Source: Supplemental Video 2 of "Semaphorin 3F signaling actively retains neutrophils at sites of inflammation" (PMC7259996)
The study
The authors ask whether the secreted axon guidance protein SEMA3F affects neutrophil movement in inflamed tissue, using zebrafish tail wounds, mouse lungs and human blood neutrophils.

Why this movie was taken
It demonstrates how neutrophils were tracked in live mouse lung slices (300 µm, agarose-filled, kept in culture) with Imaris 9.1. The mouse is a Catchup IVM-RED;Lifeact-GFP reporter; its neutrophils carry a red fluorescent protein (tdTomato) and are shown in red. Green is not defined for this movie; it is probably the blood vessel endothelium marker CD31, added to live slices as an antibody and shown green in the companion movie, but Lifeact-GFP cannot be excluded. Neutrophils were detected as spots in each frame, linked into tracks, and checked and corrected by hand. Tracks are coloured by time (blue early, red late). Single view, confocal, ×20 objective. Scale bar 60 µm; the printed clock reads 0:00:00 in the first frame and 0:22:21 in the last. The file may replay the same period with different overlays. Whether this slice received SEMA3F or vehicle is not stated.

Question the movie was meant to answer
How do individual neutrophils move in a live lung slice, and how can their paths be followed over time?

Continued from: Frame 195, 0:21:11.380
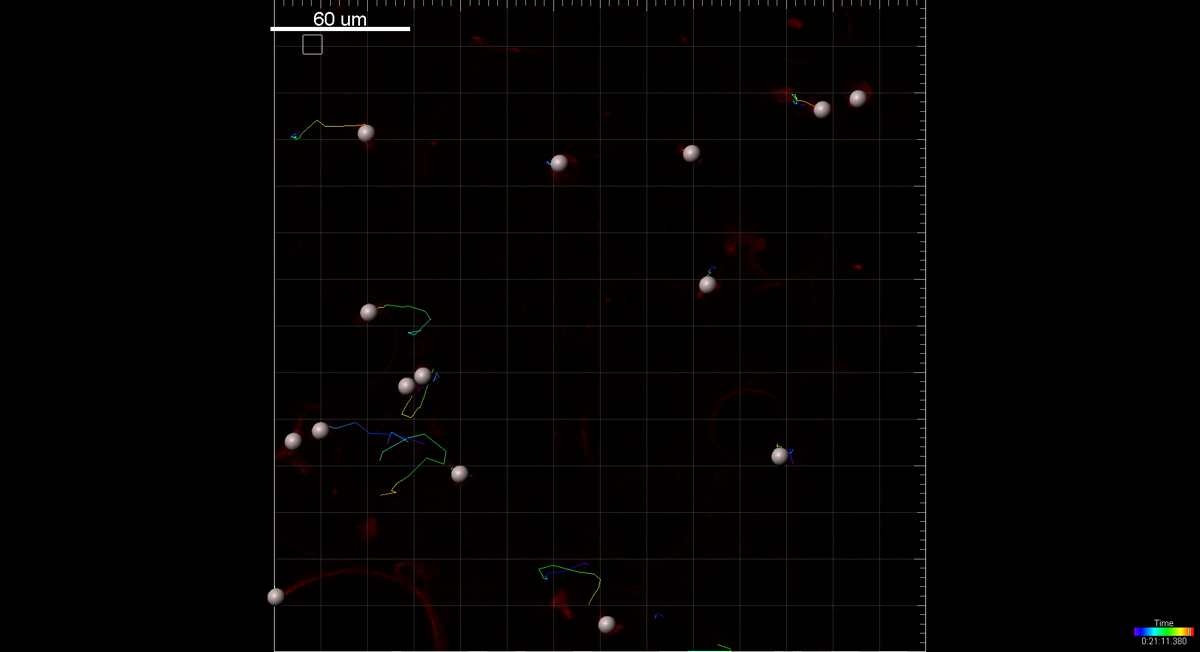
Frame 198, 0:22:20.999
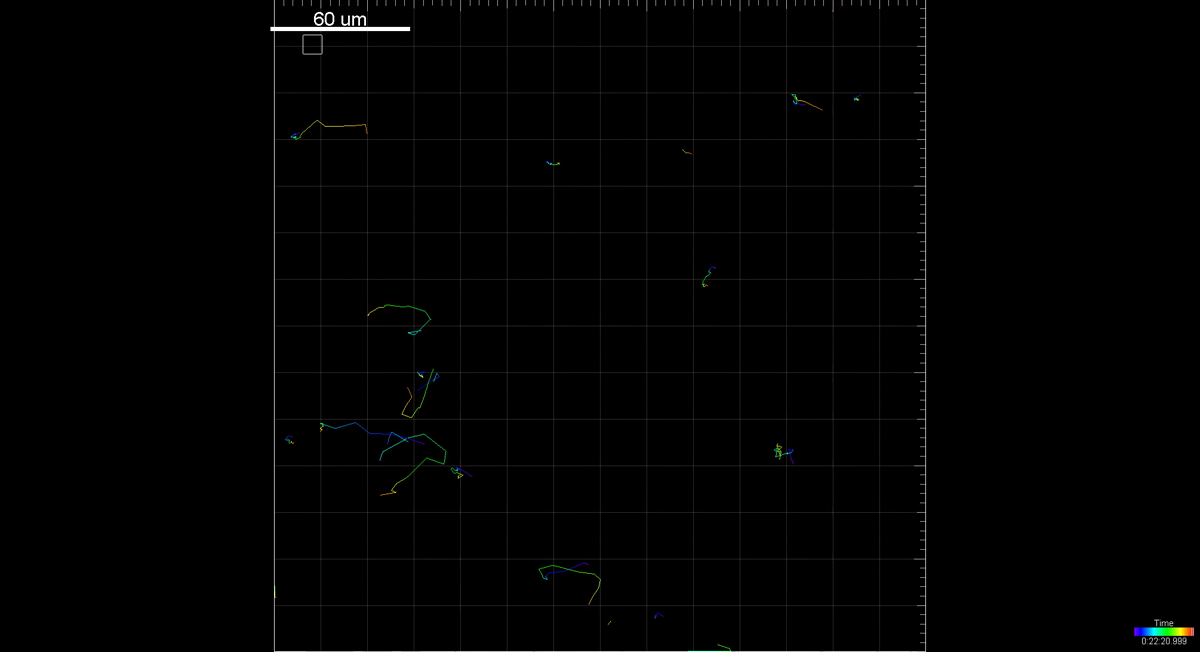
With the neutrophils themselves hidden, only their histories remain, and these show one population in different migratory states. The same whole-recording paths have been on display since the replay with tracks began, so they add no evidence about movement after 21:11.

Removing the spots exposes the paths of cells that looked still. Several carry early-to-late colours within only 4–9 µm, in differing directions. The larger of these probably reflect probing or shuffling within septa, but the smallest hardly exceed the tissue's own shift of about 3 µm and may mark cells at rest. The early left-going neutrophil crawled first, then jittered within about 4 µm for the rest of its track, perhaps confined or depolarized. The wall-bound neighbour slid about 8 µm early before holding. The tracked member of the upper-right pair shows a small tangle followed by one late straight run of about 13 µm, as expected for a cell that rested and then left.

The long tracks bend, loop and point different ways, which fits intermittent repolarization along septal routes, with no common attractant evident. The fast migrant leaves only a fragment of a few µm near its late position, so these tracks would underestimate its speed and distance.

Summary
Neutrophils in this cultured lung slice crawl along septa, probably by actin protrusion and rear contraction, without blood flow to carry them. The septal network shifts by only about 3 µm, so larger relative displacements are migration, sampled about once a minute. One or two dozen scattered neutrophils are present at 0:00. A low-field cell bursts early, rests from about 6:29 to 11:08, and covers roughly 25 µm by 16:09. A left-hand neutrophil crawls early and then jitters in place; another crosses toward a wall-bound cell, approaches near 11:08 and retreats. An upper-left neutrophil stays almost still until about 15–16 minutes, then advances about 25 µm by the printed 19:28. The fast migrant is probably a lower-septum cell that crawls to the lower edge by about 9 minutes, rests there partly in view, then covers 55–60 µm between about 15:00 and 19:28. It meets the low-field cell, and the two separate by 21:11. Two neutrophils on the upper-right wall abut from about 9 minutes for roughly ten minutes before one leaves. Others shuffle only 4–9 µm. The clock runs backward from 19:51 to about 2:00, then advances with tracks: a replay of the same minutes, continued to the end. No larger cluster forms.

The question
The movie answers partly. Individual neutrophils rest, crawl in bursts, turn and sometimes double back, while neighbours barely move; long paths point in different directions, giving no sign of one dominant attractant. The tdTomato-only frames (12:46) show the bodies to be followed, the spot-and-track frames (16:09) link positions over time, and the tracks-only frame (22:20) separates path length from net displacement. Tracking is incomplete: some neutrophils lack spots, including one of the upper-right pair, the fast migrant's burst is mostly missing, and a spot on the lower-left arc may mark autofluorescence. One-minute sampling hides shorter bursts, and focus changes and overlaps blur identities. With treatment unstated and no comparison, SEMA3F's effect cannot be judged.

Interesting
1. Neighbouring neutrophils start and stop independently, even after about 15 quiet minutes. This could reflect cell-intrinsic repolarization or local confinement. I am fairly sure of the pattern, not the cause. Imaging a polarity or F-actin reporter in neutrophils, with Rac or ROCK inhibition, would test whether polarity changes precede bursts.

2. Contacts differ in duration. Low-field neutrophils overlap for about a minute, while the upper-right pair stays together for about ten and then parts, with no others joining. In swarms, neutrophils recruit one another with signals such as LTB4 (PMC7372224); here such signals may be weak, or cells may share septal routes, adhere or overlap in depth. I am fairly sure of the durations, unsure of true contact. Fast z-stacks, simulated paths on the septal network and LTB4-receptor blockade could distinguish these.

3. One neutrophil turns at a wall junction, follows the septal mesh, and reaches the adjacent dark space by 19:28. Septa may guide migration, possibly toward airspace exit. I am fairly sure of the path, unsure of the compartment. Three-dimensional imaging with separate endothelial and epithelial markers would resolve whether it crosses.

